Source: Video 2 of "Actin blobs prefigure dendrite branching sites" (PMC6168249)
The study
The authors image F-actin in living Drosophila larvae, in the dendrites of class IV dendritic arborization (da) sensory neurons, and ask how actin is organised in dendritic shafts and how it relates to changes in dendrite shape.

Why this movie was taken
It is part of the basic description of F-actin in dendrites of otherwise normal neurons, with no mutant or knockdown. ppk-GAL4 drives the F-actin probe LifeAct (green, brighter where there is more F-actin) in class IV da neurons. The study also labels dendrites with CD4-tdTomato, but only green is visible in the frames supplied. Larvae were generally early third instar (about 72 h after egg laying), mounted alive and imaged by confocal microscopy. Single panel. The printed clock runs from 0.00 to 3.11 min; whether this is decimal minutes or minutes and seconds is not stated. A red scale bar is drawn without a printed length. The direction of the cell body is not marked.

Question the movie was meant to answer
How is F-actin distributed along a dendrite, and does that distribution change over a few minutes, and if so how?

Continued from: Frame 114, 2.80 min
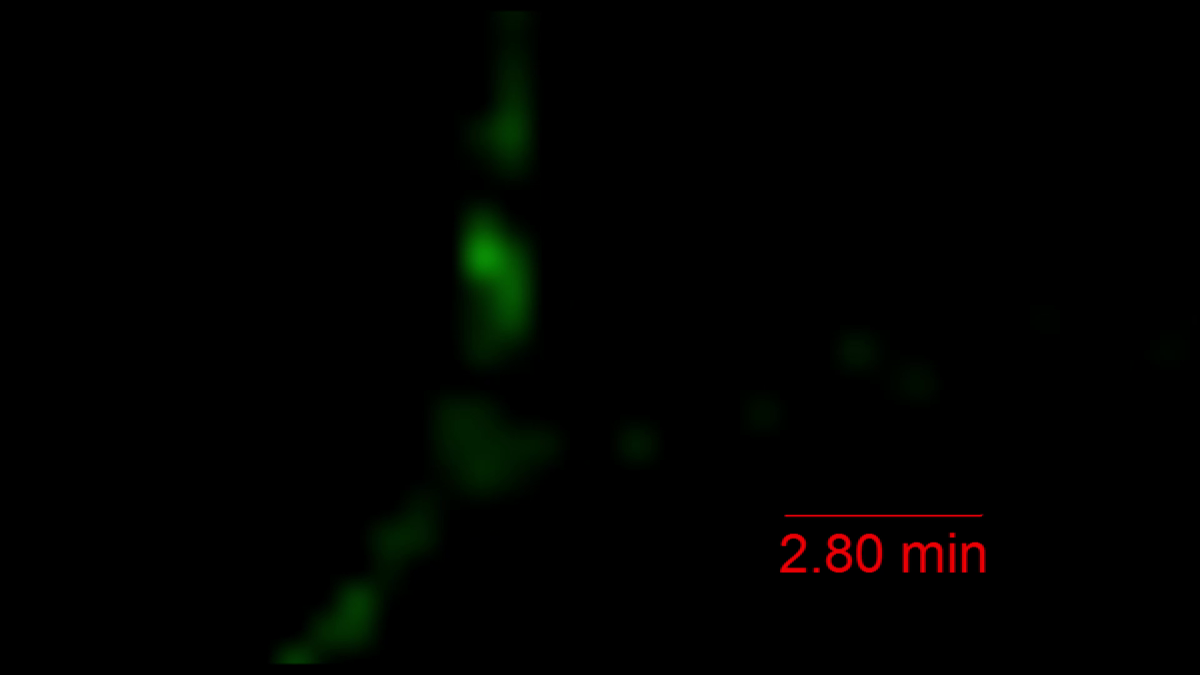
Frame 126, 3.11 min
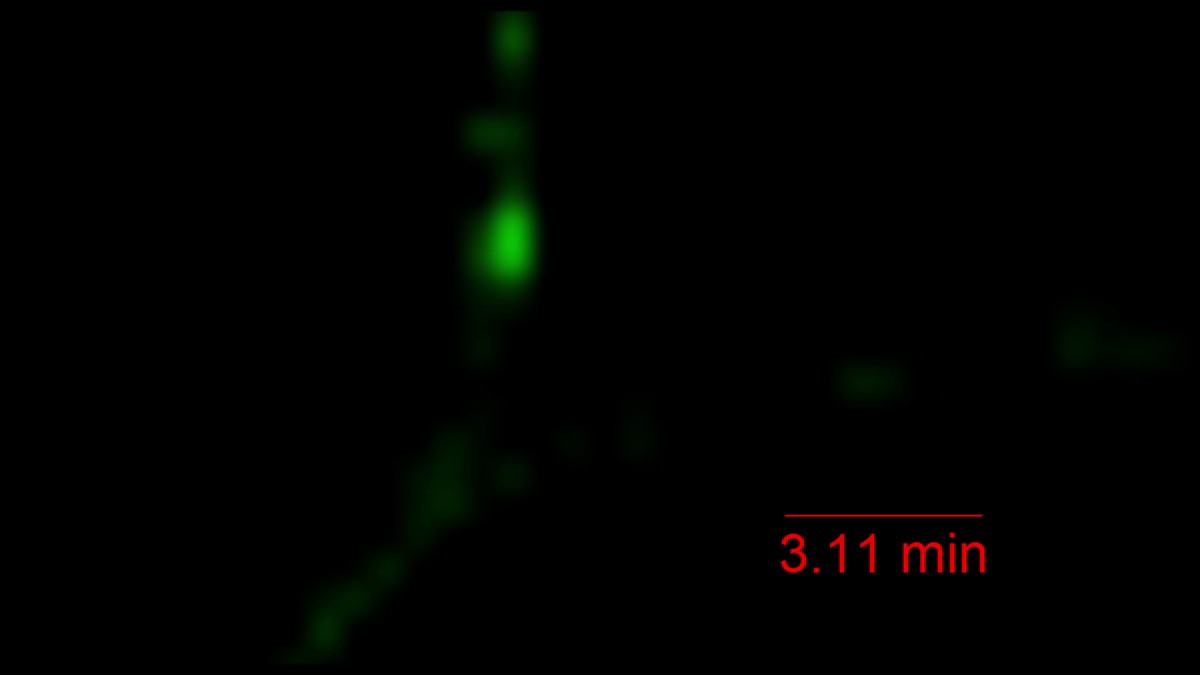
The dendrite packs its main F-actin patch into a smaller, brighter core and moves it on again: front and rear both shift by about a fifth of a scale-bar length away from the fork, as the tail thins to a faint strand. The peak itself advances less and returns to the opposite side of the shaft. The summed signal rises by roughly a quarter, less than the peak does, so filaments were probably drawn together from the tail with some assembly added. This recovery argues against bleaching as the cause of the patch's earlier dimming, though a slow overall loss of LifeAct signal remains possible.

F-actin at the fork thins and redistributes: its broad pool becomes an elongated patch leading into the third arm, whose spots merge into a dim line, plus a small separate spot. The thinnest arm loses signal near the fork but gains patches farther out. Ahead of the core, a weak strand fills the gap and a distal patch brightens.

Across the movie, the main F-actin patch leaves the fork and travels steadily into one arm, covering about 0.9 scale-bar length at roughly a third of a bar per minute, while smaller patches and strands change around it. Motile actin blobs and stationary puncta have both been described in dendrites of these neurons (PMC12516318). Without the cell body's direction or the membrane signal, I can't call this outward transport or link it to shape change.

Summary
Class IV da neurons sense noxious stimuli through dendrites whose microtubule-rich shafts also contain F-actin. Here LifeAct reports F-actin as separate patches and strands around an apparent three-way fork, dense in one core and near or below detection in the gaps. The main event is the departure of that core from the fork. It stays there to about 0.62 min, when a thick column joins it to one arm; by 0.94 min the column has been packed into a brighter core, whose peak has begun to shift along that arm. The peak then moves the same way at every step, about 0.9 scale-bar length between 0.31 and 3.11 min, at a nearly constant third of a bar per minute. On the way the patch loses about half its signal at 1.25, re-condenses at 1.56, fades and stretches at 2.49 and condenses again by 3.11 min, leaving only weak F-actin at the fork. The other arms alternate between spots, beaded lines and near-absence, while the fork's visible layout persists and a spot in the thinnest arm recurs at the same place, so the field has not drifted. Carried filaments, or a zone assembling in front and disassembling behind, would both explain this. Total LifeAct signal falls by about a quarter over the movie, so some bleaching is possible, but it cannot explain the recoveries or the movement; focus changes may contribute to some steps.

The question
F-actin is distributed unevenly along these dendrites, and the distribution changes within tens of seconds. The movie answers this clearly for this short region: local patches come and go within one 19 s step, while the largest patch persists for three minutes and travels from the fork into one arm. Such travel agrees with motile actin blobs reported in class IV dendrites (PMC12516318). How it moves is not answered: sliding, spreading and local turnover cannot be separated at 19 s intervals. Direction relative to the cell body is unknown, the scale bar is unlabelled, so speed in micrometres cannot be given, and without the membrane signal no link to branching or shape change can be tested. One region of one neuron cannot show how general this is.

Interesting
1. The main patch advances almost linearly for nearly three minutes although its brightness, outline and side of the shaft keep changing. It could be a travelling zone of polymerisation or carried filaments. I am confident of the steady movement, not the mechanism. Photoconvertible actin, imaged every second or two, would show whether the same molecules move; loss of the actin-severing protein Twinstar/cofilin, reported to make such patches fewer and more static (PMC8534399), would test a need for turnover.

2. The patch dims and rebrightens twice (1.25 to 1.56 and 2.49 to 3.11 min). Each dimming is a loss of nearly half its summed signal or more, whereas each recovery is mainly packing into a smaller space. The thinnest arm nearly vanishes at both dimmings, so focus may contribute, although the third arm does not fall with it at 1.25 min. Two cycles do not establish a rhythm. Longer volumetric imaging normalised to the membrane marker, with acute Arp2/3 or formin inhibition, would test pulsed assembly.

3. F-actin re-forms at the fork at 2.49 min after nearly clearing at 2.18, while the main patch is already well along the arm. The fork may retain nucleators, or material may arrive undetected; I am moderately sure of the return, unsure of the cause. Imaging a tagged nucleator with LifeAct, then following the membrane for tens of minutes, would test this and whether such sites branch.

